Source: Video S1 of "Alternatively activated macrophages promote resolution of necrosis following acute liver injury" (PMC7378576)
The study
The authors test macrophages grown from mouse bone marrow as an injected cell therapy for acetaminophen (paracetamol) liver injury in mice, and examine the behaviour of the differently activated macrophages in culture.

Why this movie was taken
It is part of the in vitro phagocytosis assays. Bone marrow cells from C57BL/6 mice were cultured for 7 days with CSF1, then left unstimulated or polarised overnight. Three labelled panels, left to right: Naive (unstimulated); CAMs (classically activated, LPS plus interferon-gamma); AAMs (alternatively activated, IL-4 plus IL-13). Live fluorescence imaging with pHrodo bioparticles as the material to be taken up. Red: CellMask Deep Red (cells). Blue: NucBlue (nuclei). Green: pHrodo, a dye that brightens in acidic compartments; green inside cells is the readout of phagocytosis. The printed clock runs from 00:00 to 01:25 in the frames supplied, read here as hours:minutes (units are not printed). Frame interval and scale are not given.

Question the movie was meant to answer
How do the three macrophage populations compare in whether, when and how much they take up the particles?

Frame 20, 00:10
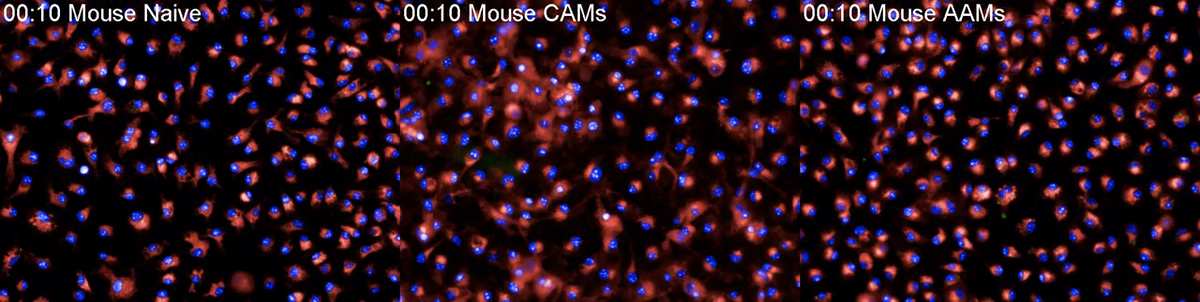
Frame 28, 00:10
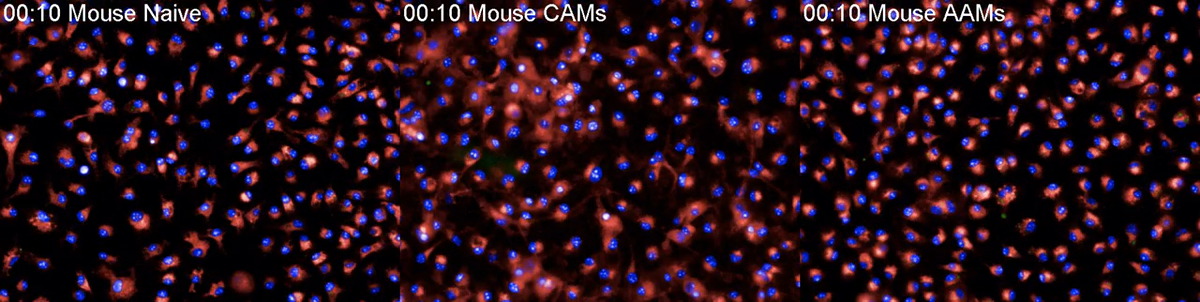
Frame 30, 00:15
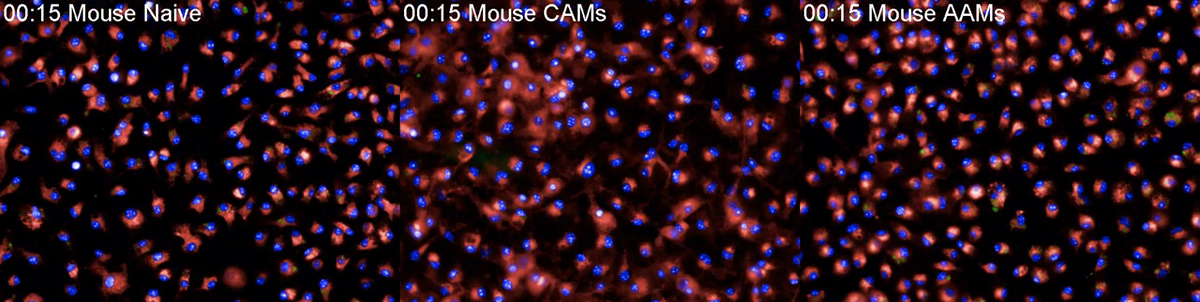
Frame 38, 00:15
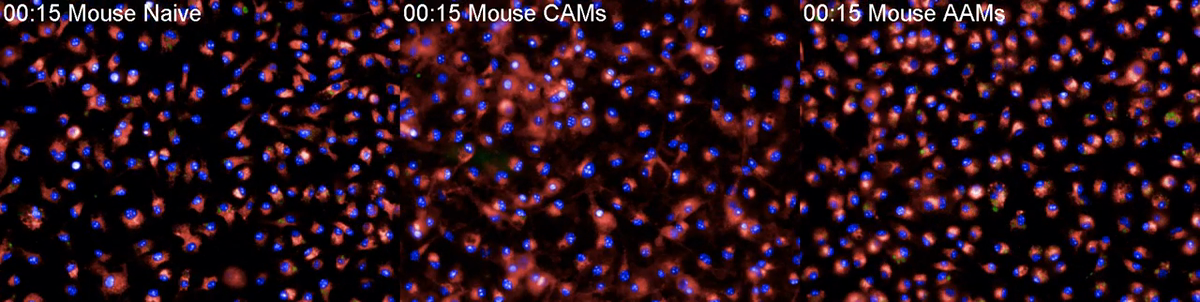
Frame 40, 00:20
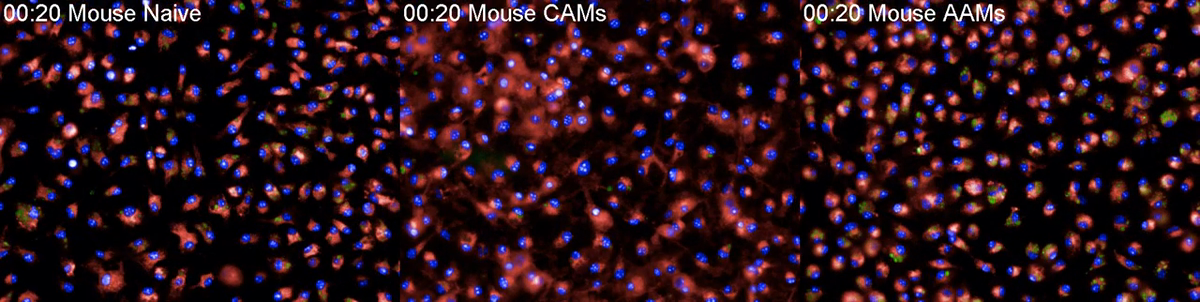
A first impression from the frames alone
A CAM holds dark, CellMask-poor vacuoles 15 to 20 minutes before pHrodo appears in the same region. From about 00:10 to 00:25 this CAM has several round, dark pits in the cytoplasm beside its nucleus and no clear pHrodo. From 00:30 specks appear around the pits. By 00:45 to 00:50 pHrodo forms a rosette of lobes around a CellMask-positive centre where the pits had been, and it persists to 01:25. Inference: the pits may be sealed phagosomes or macropinosomes that stay near neutral before acidifying. If so, part of the CAM lag is slow maturation rather than absent uptake, which is the distinction pHrodo alone cannot make. In other work interferon-gamma delayed phagosome maturation (cited in note 0). It is one cell, and the pits could be empty vacuoles with cargo arriving later.

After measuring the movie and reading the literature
Dark cell pockets do not predict acid signal
One inflammatory-type macrophage really does show dark pockets before the acid-sensing dye lights up beside and partly within them, but counted across the movie such pockets light up no more often than ordinary cytoplasm, so they are no evidence that slow acidification causes the late signal.

What decides the question first: no test in this movie can show that a dark pit holds a particle, because unacidified pHrodo is invisible, and the test that could be run, whether pits turn green more often than ordinary cytoplasm, came out against the claim. Of 25 pits in CAMs first seen at 5-20 min, 8 turned green within 25 min, about the rate of matched cytoplasm in the same cells (23-28%) and in other CAMs (18-25%).

The single cell is nevertheless there. The movie has 18 distinct images at 5 min spacing. At 10-25 min the compact CAM beside the broad CAM has CellMask-poor pits next to its nucleus; by 45-50 min a pHrodo rosette surrounds a CellMask-positive centre. One pit, followed through time, is about a third as bright as the cell centre at 15-25 min, has no pHrodo through 35 min, then rises. But the earliest and brightest lobe forms where CellMask had been strong, not in a pit. 'Same region' holds; 'where the pits had been' holds for one lobe at best. A second CAM is cleaner: a hollow at 10 min fills with pHrodo by 25 min. That makes 2 CAMs by eye out of 127 tracked, chosen because they fit.

One measurement favoured the claim: CAM pits first seen at 15-20 min gained more pHrodo than same-cell cytoplasm ten minutes later (n=12, p=0.005, uncorrected). The yes/no count in the same window (4 of 15 against 28%) does not agree.

The step from pits to slow CAM maturation fails. Pits exist at 00:00 and in all three populations. Delays for pits that turned green were 15 min in naive (15 of 23), 22.5 in CAM (6 of 17) and 30 in AAM (14 of 16) by median, so they are not longest in CAMs. CAMs with pits turned green no later than CAMs without. A naive cell is pitted, then green, within about 10 min.

The paper does not discuss pits or maturation, but Fig. 4C shows this very cell, Fig. 4D plots the CAM lag, and the human Fig. S11 adds nothing on vacuoles. Figure and movie times appear to differ 1.3-1.5 fold by eye, so absolute delays are uncertain. That interferon-gamma delays maturation is published (PMC9713710), as is greater M2 phagosome maturation (PMC10456865).

Verdict: a real sight in one cell, ordinary in kind. What the pits contain, whether they are sealed and their pH are untested; as evidence for slow acidification in CAMs it is not supported.

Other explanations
1. Some pits are zymosan phagosomes or cups seen by dye exclusion before pHrodo brightens. About 28%, and possible for the two clear CAMs. For: cargo is pHrodo zymosan, whose few-micrometre size (established knowledge) suits 3-5 px pits (scale inferred). Against: no excess in the site-matched count. The needed test, a pH-insensitive label on the particle, cannot be run here.
2. CAM-specific slow maturation explains part of the CAM lag. About 7%. For: literature on interferon-gamma. Against: median delay of those tracked pits that turned green was 15 min naive (15 of 23), 22.5 CAM (6 of 17), 30 AAM (14 of 16) (censored, noisy): not longest in CAMs. A large naive cell is pitted then green within about 10 min. CAMs with pits turned green no later than those without (42.5 against 40 min, n=14 and 93, p=0.8). 11 of 17 CAM pits never turned green.
3. Unsealed cups, surface particles or gaps between protrusions: not separable in widefield; about 5% as sole cause.
4. Pure focus or compression artefact: unlikely for this cell; several successive images and Fig. 4C show the pits.

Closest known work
Nearest opened: PMC9713710 (passages): interferon-gamma delays phagosome maturation yet increases uptake; pHrodo and DQ-BSA beads, bulk signal.
PMC10456865 (passages): pHrodo and DQ-BSA beads in IFN-gamma or IL-4 macrophages; says M2 mature and acidify phagosomes more than M1; plate-reader based.
PMC4214780 (Canton 2014): requested, not in the open collection; known only as cited in PMC10456865.
PMC6405516 and PMC5432432: search openings only; phagosomal pH in human phagocytes, and interferon-gamma/Rab20 spacious phagosomes with M. tuberculosis.
Left as new: only the sight of CellMask-poor pits before pHrodo in 2 CAMs, with no demonstrated link.

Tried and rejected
A first, looser pit detector also picked up gaps between cells; pits there showed less later pHrodo than controls in all panels. Its replacement needs enclosure on nearly all sides, finds both CAM cases seen by eye, but misses a pitted neighbour near x 780, y 45 that gains only a small speck, so counts are low estimates. My own earlier positive reading from pHrodo gain was dropped after a matched-site count gave no clear excess; that count uses a fixed nuclear frame, so cell turning weakens it for pits and controls alike. A tracker that follows pits gave 6 of 15 CAM pits green within 25 min for the 15-20 min window, 2 of 10 for 5-10 min, also short of a clear effect. Pits at 00:00 as a negative control: green within 25 min in 0 of 7 naive, 0 of 5 CAM, 2 of 6 AAM cells, confounded by few cells being green that early. Human-movie counts failed. Low-threshold AAM onset times are inflated by unmixing error.

